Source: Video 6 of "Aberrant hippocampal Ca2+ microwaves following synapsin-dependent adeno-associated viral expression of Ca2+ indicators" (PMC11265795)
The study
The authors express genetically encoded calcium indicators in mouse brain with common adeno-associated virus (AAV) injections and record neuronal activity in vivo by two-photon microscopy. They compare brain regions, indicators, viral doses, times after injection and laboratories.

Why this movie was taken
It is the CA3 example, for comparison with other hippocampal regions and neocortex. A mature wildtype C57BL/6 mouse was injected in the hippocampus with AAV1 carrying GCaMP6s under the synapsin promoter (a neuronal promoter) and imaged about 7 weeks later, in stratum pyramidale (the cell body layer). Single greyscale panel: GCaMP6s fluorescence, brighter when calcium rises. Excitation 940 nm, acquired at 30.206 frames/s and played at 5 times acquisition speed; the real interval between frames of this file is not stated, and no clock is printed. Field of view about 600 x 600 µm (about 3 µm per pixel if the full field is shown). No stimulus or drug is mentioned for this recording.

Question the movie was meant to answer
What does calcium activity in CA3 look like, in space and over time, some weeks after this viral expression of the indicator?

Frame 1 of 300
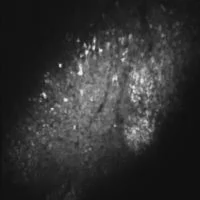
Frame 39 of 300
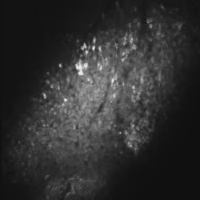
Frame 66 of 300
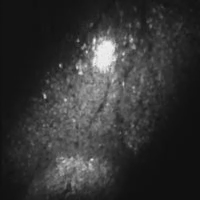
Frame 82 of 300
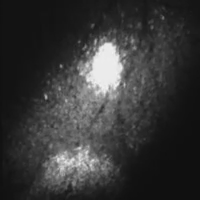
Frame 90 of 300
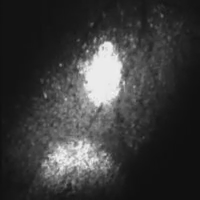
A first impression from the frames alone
The first event's territory is not re-entered by later waves, as if earlier activity sets their borders. Seen: the patch active at frame 1 lies beyond the dark strips next to the later upper core. The upper core's flank on that side stops near that territory and hardly widens (frames 90-150). The patchy lower-flank branch also stalls close to it, and the late group (frames 282-300) appears mainly beside the old patch, farther out. Inference: the events may tile the tissue because recently active neurons remain refractory or depleted. A fixed barrier such as the vessels, a layer or focus boundary, or low expression is an equally serious explanation.

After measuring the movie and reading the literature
A calcium wave's border is not explained by history
In one recording from hippocampal area CA3, a large calcium wave stops beside a patch that was active earlier, but it stops in the same way on its other side in tissue that had been quiet, and about a third of the old patch fires again, so earlier activity is not shown to set the borders.

The test that would decide the claim cannot be run: whether the same border moves when recent history changes. That needs many waves over the same CA3 tissue, and this is one mouse and one short clip, with the first event cut off by the start of the file.

What is seen. The upper core does stop beside the old patch, at x = 124-128, while the patch begins at x = 129-138. Tissue just beyond hardly rises in frames 60-150. So the border is real.

The patch is nevertheless re-entered. By frame 300, 1380 of its 3870 pixels (36%) have risen again by more than 0.5 dF/F, or 26% at a threshold of 1.0. Its lower left returns to baseline and peaks again at frames 162-183, and the late group lies partly on the patch (836 of 2173 pixels).

What counts for the reader. The patch is under-recruited: when its outline is moved to 90 other places in the tissue, none is recruited as little later on. Well-separated second peaks are also rare at short lags in every movie, and recruitment looks low at 15-60 frames in Videos 1-3, although slow indicator decay would hide early second peaks. A short recovery time therefore stays possible.

What counts against. Tissue on the same side but outside the patch is recruited just as little (34% against 37%), so place explains the deficit as well as history does. The core's other flank is the best internal control: in 16 of 17 rows where the facing tissue had been quiet in frames 1-60, that flank also stalled between frames 97 and 130, and the tissue was recruited later in all 16. These rows belong to one wave and count as one event, and 8 further rows are uninformative because the left tissue had been active. Still, stopping beside quiet, recruitable tissue shows that a flank can stall without a visible earlier event. Low expression does not explain the right border, and no strong vessel trough lies on it.

Re-entry occurs in 5 of 5 other movies, though in only 4.6% and 9.0% of active points in Videos 2 and 3. The paper's Fig. 1d also shows groups recruited again within tens of seconds, and its text describes the waves as spatially confined without analysing borders.

Refractory borders are established for retinal waves and modelled for spreading depression. Here they would be a known kind of rule in a new setting, and they are not shown. My choice, packets of limited width, is an inference at about 50%; refractory tissue is about 30% and a fixed line about 15%.

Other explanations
1. Refractory or depleted tissue sets the right border (about 30%). For: the shift test above; 90.7% of grid points show one event; well-separated second peaks come at lags whose 5th percentile is 64-144 frames in all 6 movies (>0.6 dF/F); recruitment next to an active neighbour at 15-60 frames is 0.24, 0.00 and 0.13 in Videos 1-3 against 0.84-0.90 in tissue with no earlier event. Against: slow decay hides early second peaks and so biases both lag measures; the shortest lags are 37-65 frames in 5 of 6 movies and Video 4 is 60; the 15-60 frame rate is 0.70 in Video 5 and 0.47 here; the left-flank stall needs no history. The core stalled at 90-150 frames after f1, when points elsewhere re-fire at 0.55-0.96 (60-120 frames). A recovery time that varies with place would rescue it and is untested.
2. Fixed line (vessel, layer, focus) (about 15%). For: the edge is nearly straight and runs on above E1; the whole x>=128 side is recruited little. Against: baseline dips only slightly at x = 121-130, and the lower branch enters E1. One pass of the core cannot show whether the line is fixed.
3. Low expression beyond the border (about 3%). Against: baseline is about 63-74 grey levels near the border, and E1 lit this tissue.
4. Re-entry is scattered light (about 2%). Against: second peaks reach 3.4 dF/F and move down through f162-183. For: fine texture matches E1 only weakly, r = 0.18.

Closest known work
PMC11265795 (opened): the source; confined, recurring waves; no border or history test. PMC4256014 (opened), nearest for the proposed rule: retinal wave boundaries are attributed to regions still refractory for tens of seconds; same rule, different tissue, with known cellular basis. PMC3882242 (opened): model in which a spreading depression wave bypasses a still-recovering area. PMC5784157 (not opened, abstract): slow moving wave in epileptic hippocampus in vitro. Left as new: nothing established; only an untested possibility that the retinal-type rule applies to hippocampal microwaves. Five searches found no paper on it.

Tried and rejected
Peak-time maps as evidence of tiling: one time per pixel tiles by construction. Pair test of recruitment against lag: weak support only, because decay and front fragments bias short lags. Window footprints in Videos 2, 3 and 5: several window pairs cut one continuous wave (median lags 5-41 frames), so low overlap there is not exclusion. Fine-texture match of E1 cells to re-entering cells: 0.18, below the match to baseline (0.58), so same-cell re-firing is not shown. Shift test of E1 recruitment: came out for the reader (0 of 90), but the same-side comparison (0.34 against 0.37) removes its force, as shifts mostly land in the well-recruited left half.

